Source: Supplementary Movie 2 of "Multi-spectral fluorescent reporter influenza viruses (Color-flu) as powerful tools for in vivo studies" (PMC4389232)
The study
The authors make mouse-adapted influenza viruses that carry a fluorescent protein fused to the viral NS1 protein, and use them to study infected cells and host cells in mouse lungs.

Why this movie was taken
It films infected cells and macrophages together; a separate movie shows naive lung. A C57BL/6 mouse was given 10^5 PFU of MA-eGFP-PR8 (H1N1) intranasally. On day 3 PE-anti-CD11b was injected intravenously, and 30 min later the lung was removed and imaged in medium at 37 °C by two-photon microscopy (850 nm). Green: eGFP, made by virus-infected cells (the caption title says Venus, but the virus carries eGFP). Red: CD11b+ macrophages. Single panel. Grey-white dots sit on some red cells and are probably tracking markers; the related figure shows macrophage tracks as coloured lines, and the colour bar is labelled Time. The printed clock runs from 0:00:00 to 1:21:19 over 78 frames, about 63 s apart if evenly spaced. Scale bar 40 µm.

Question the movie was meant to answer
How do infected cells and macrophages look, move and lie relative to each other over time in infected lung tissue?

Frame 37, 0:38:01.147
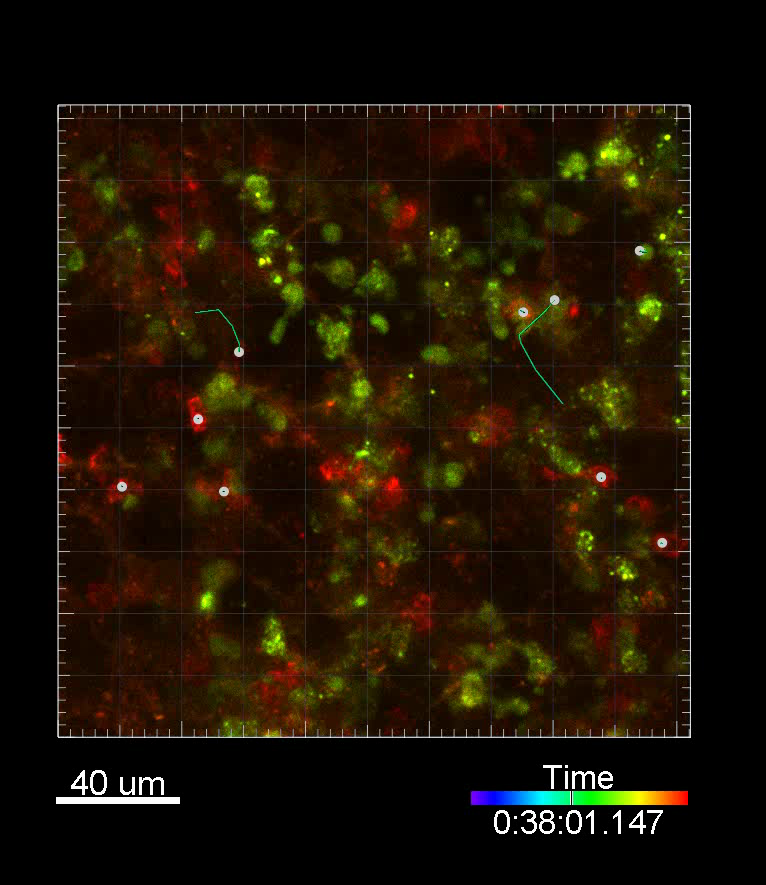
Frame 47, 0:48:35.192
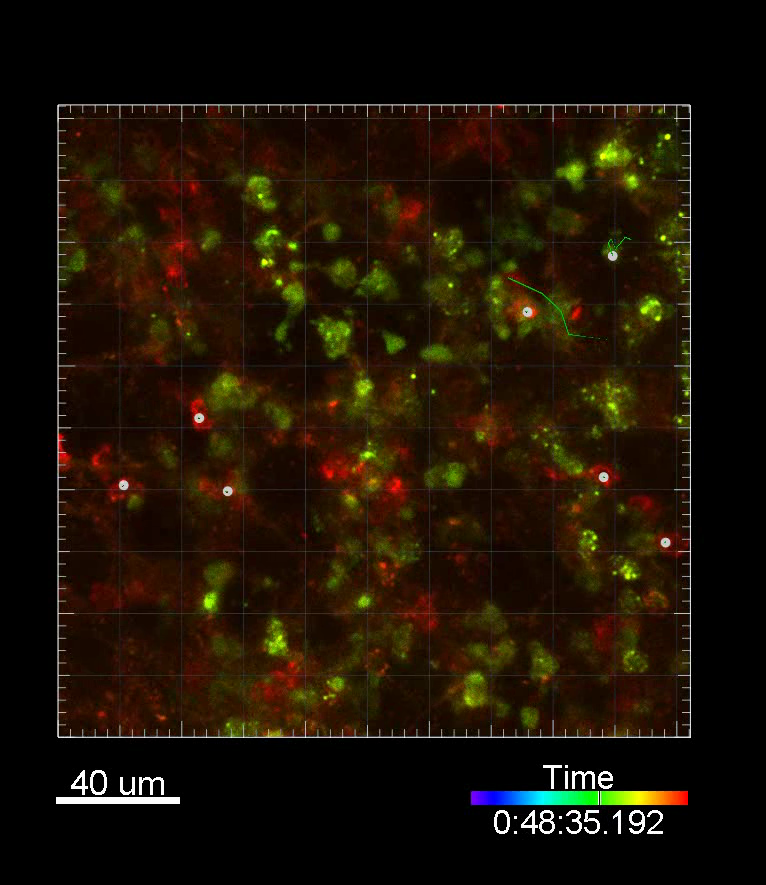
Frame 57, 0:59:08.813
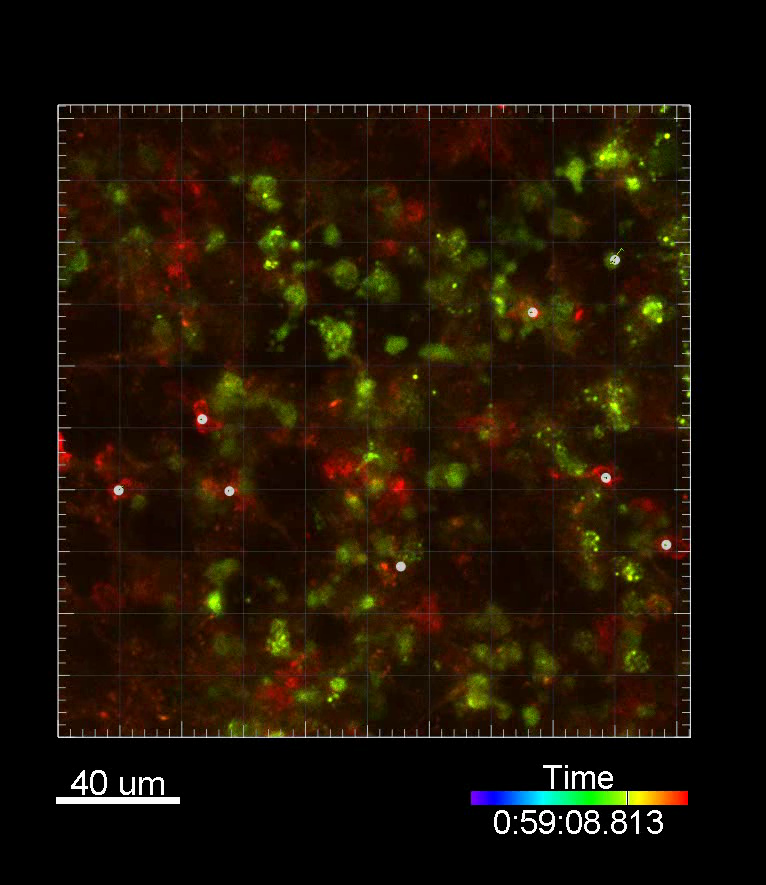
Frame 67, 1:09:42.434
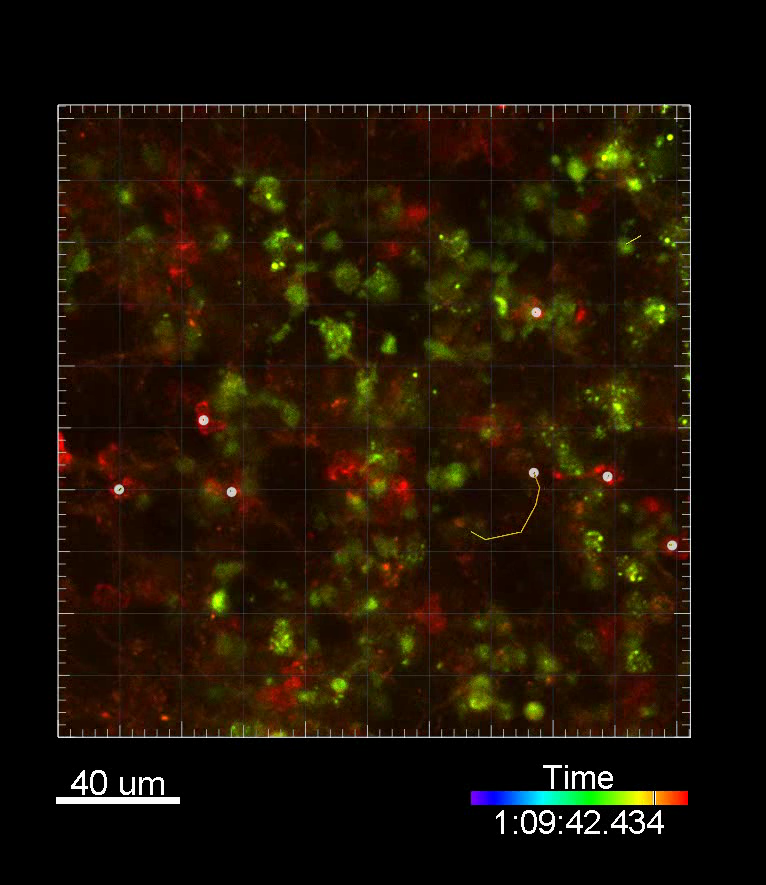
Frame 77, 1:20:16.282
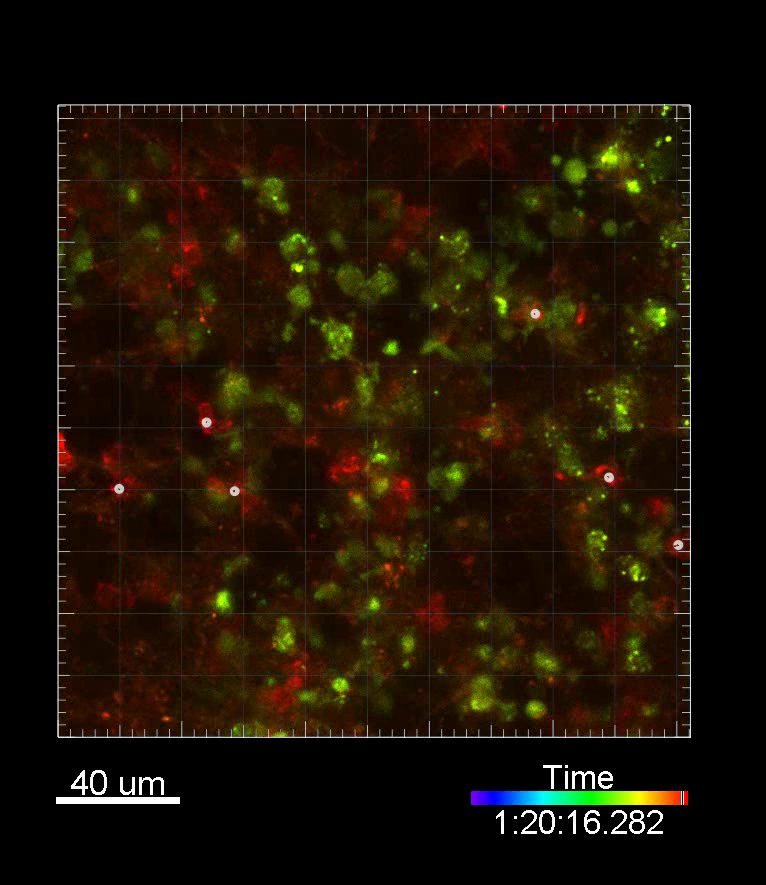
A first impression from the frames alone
A small eGFP-positive core becomes lastingly enclosed by CD11b signal. Seen: the core lies to one side of the patch until about 0:38. It is nearer by 0:48, sits at the middle by 0:59, and stays there to the end with CD11b signal curving round it. The core moves more than the patch, and small bright specks nearby keep their places, so local refocusing is a less complete explanation. Inference: this could be uptake of an infected-cell fragment, a productively infected CD11b-positive leukocyte, or a leukocyte wrapping a target. About 20 minutes of stable overlap is longer than the visible crawler encounters. It is the best candidate here for the infected-cell/phagocyte interaction the movie was made to find, but stacking in depth remains possible.

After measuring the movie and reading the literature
Green infected-cell fragment moves into an immune cell's outline
In flu-infected mouse lung, one small green (virus-reporter) body shifts from the edge to the middle of a red-labelled immune-cell patch and stays there for about 20 minutes, but the flat movie cannot show whether it was swallowed, cupped or simply overlain.

The test that matters, where the green core and red signal lie in depth, cannot be run on this flat rendering. The one available focus check came out partly against uptake. What follows concerns one event in one movie.

Infected lung cells that round up and bleb are expected prey for phagocytes. Here a ring-like green core about 5 µm wide ends in the middle of a CD11b-positive patch. Its distance from the patch centre, with the core masked out, goes from 6.0 µm to 1.6 µm and stays small for about 20 minutes. That result barely depends on how green bleed-through is corrected. Red/green in the core rises from about 0.75 to 1.1-1.2, and none of 57 other cleanly measurable green objects rises as much. Late in the movie red increases while green falls, which bleed-through cannot do.

Several parts of the first description fail. The change starts near 0:22, not 0:38. Neighbours drift by 3-19 pixels rather than keeping their places. The core's relative movement, about 5.6 µm, is exceeded by 5 of 57 other objects. The core already sat on the edge of a dim green body capped by red in frame 1. And it is not enclosed: strong red spreads from none to six of eight sectors, leaving west and south-west open. Part of the right-hand red appears as a CD11b-positive crawler passes; whether that cell joined is untested.

Depth remains the main rival. As the movement begins, core green drops to 0.76, and 9 of 15 neighbours dim as well while the field as a whole does not. A local axial shift is therefore likely part of the story, although the approach continues long afterwards. A single dual-positive cell moving an inclusion inward also fits. Because the antibody was given intravenously shortly before harvest, 'macrophage' is uncertain (inference).

The source paper describes attachment, blebbing and Venus-positive macrophages, but not this event or any engulfment in what I read. The nearest paper opened, PMC10464834, already states that macrophages phagocytosed infected cells or fragments in PR8 lung by two-photon microscopy. Phagocytosis of apoptotic influenza-infected cells is reviewed in PMC5624992, and PMC5589842 attributes much NS1-Venus signal to uptake.

Seen: approach, colour change and partial surrounding in projection. Untested: contact in depth, internalisation, cause and cell type. At best this is one ambiguous case of a known process, with cupping or uptake only narrowly ahead of stacking.

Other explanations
1. Stacking, tilt or rotation in depth; about 37%. For: 9 of 15 neighbours dim together at the onset, drift is non-uniform, the view is flat. Against: the red/green rise is unmatched among 57 other clean objects, and the core keeps approaching the centre long after the step (frames 35-60).
2. One infected or antigen-loaded CD11b-positive cell whose bright inclusion shifts inward; about 19%. For: dim green body under the red cap from frame 1; Fig. 3c has 7.48% Venus-positive among F4/80-positive cells, mostly CD11b-high. Against: the core first lies outside the strongest red.
3. Display or codec artefact; about 4%. For: compression jumps every 12 frames, green bleed-through. Against: gradual change, result stable across bleed corrections, stable reference cells.
4. Autofluorescent core: cannot be tested without a naive green channel; it would change only what the core is.

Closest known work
Nearest: PMC10464834 (opened). Two-photon study of PR8-infected mouse lung stating that F4/80+ macrophages phagocytosed virus-infected cells or cell fragments. Same proposed process, method and virus background; different marker, and the passages read give no time course of one uptake. Left as new: one ambiguous time-resolved approach of a core into a CD11b patch.
PMC5624992 (opened): review of macrophage and neutrophil phagocytosis of apoptotic influenza-infected cells in mice, citing Hashimoto 2007 (not opened).
PMC5589842 (opened): NS1-Venus virus; about 85% of Venus-positive lung cells at 2-3 dpi were HA-negative and attributed to antigen uptake; flow cytometry.
PMC4389232 (source, opened): attachment, blebbing, Venus-positive macrophages.
PMC10818453 (search listing only): Color-flu with neutrophils and macrophages in zebrafish.

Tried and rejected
- Whole-image registration: zero shift because the printed grid dominates; replaced by tracking neighbours.
- Uniform drift as the whole cause: rejected, though 5 of 57 clean objects move more than the core.
- Bleed-through as the whole source of late red: rejected.
- Core pulling the red centroid towards itself: rejected, distances hold with the core masked.
- Raw red alone: equal at start and end, uninformative.
- Axial shift: not rejected; neighbours dim at the onset.
- First ranking over 132 objects: kept only after removing border, marker-touched and duplicate objects, leaving 58.
- Naive movie as control: no green channel.

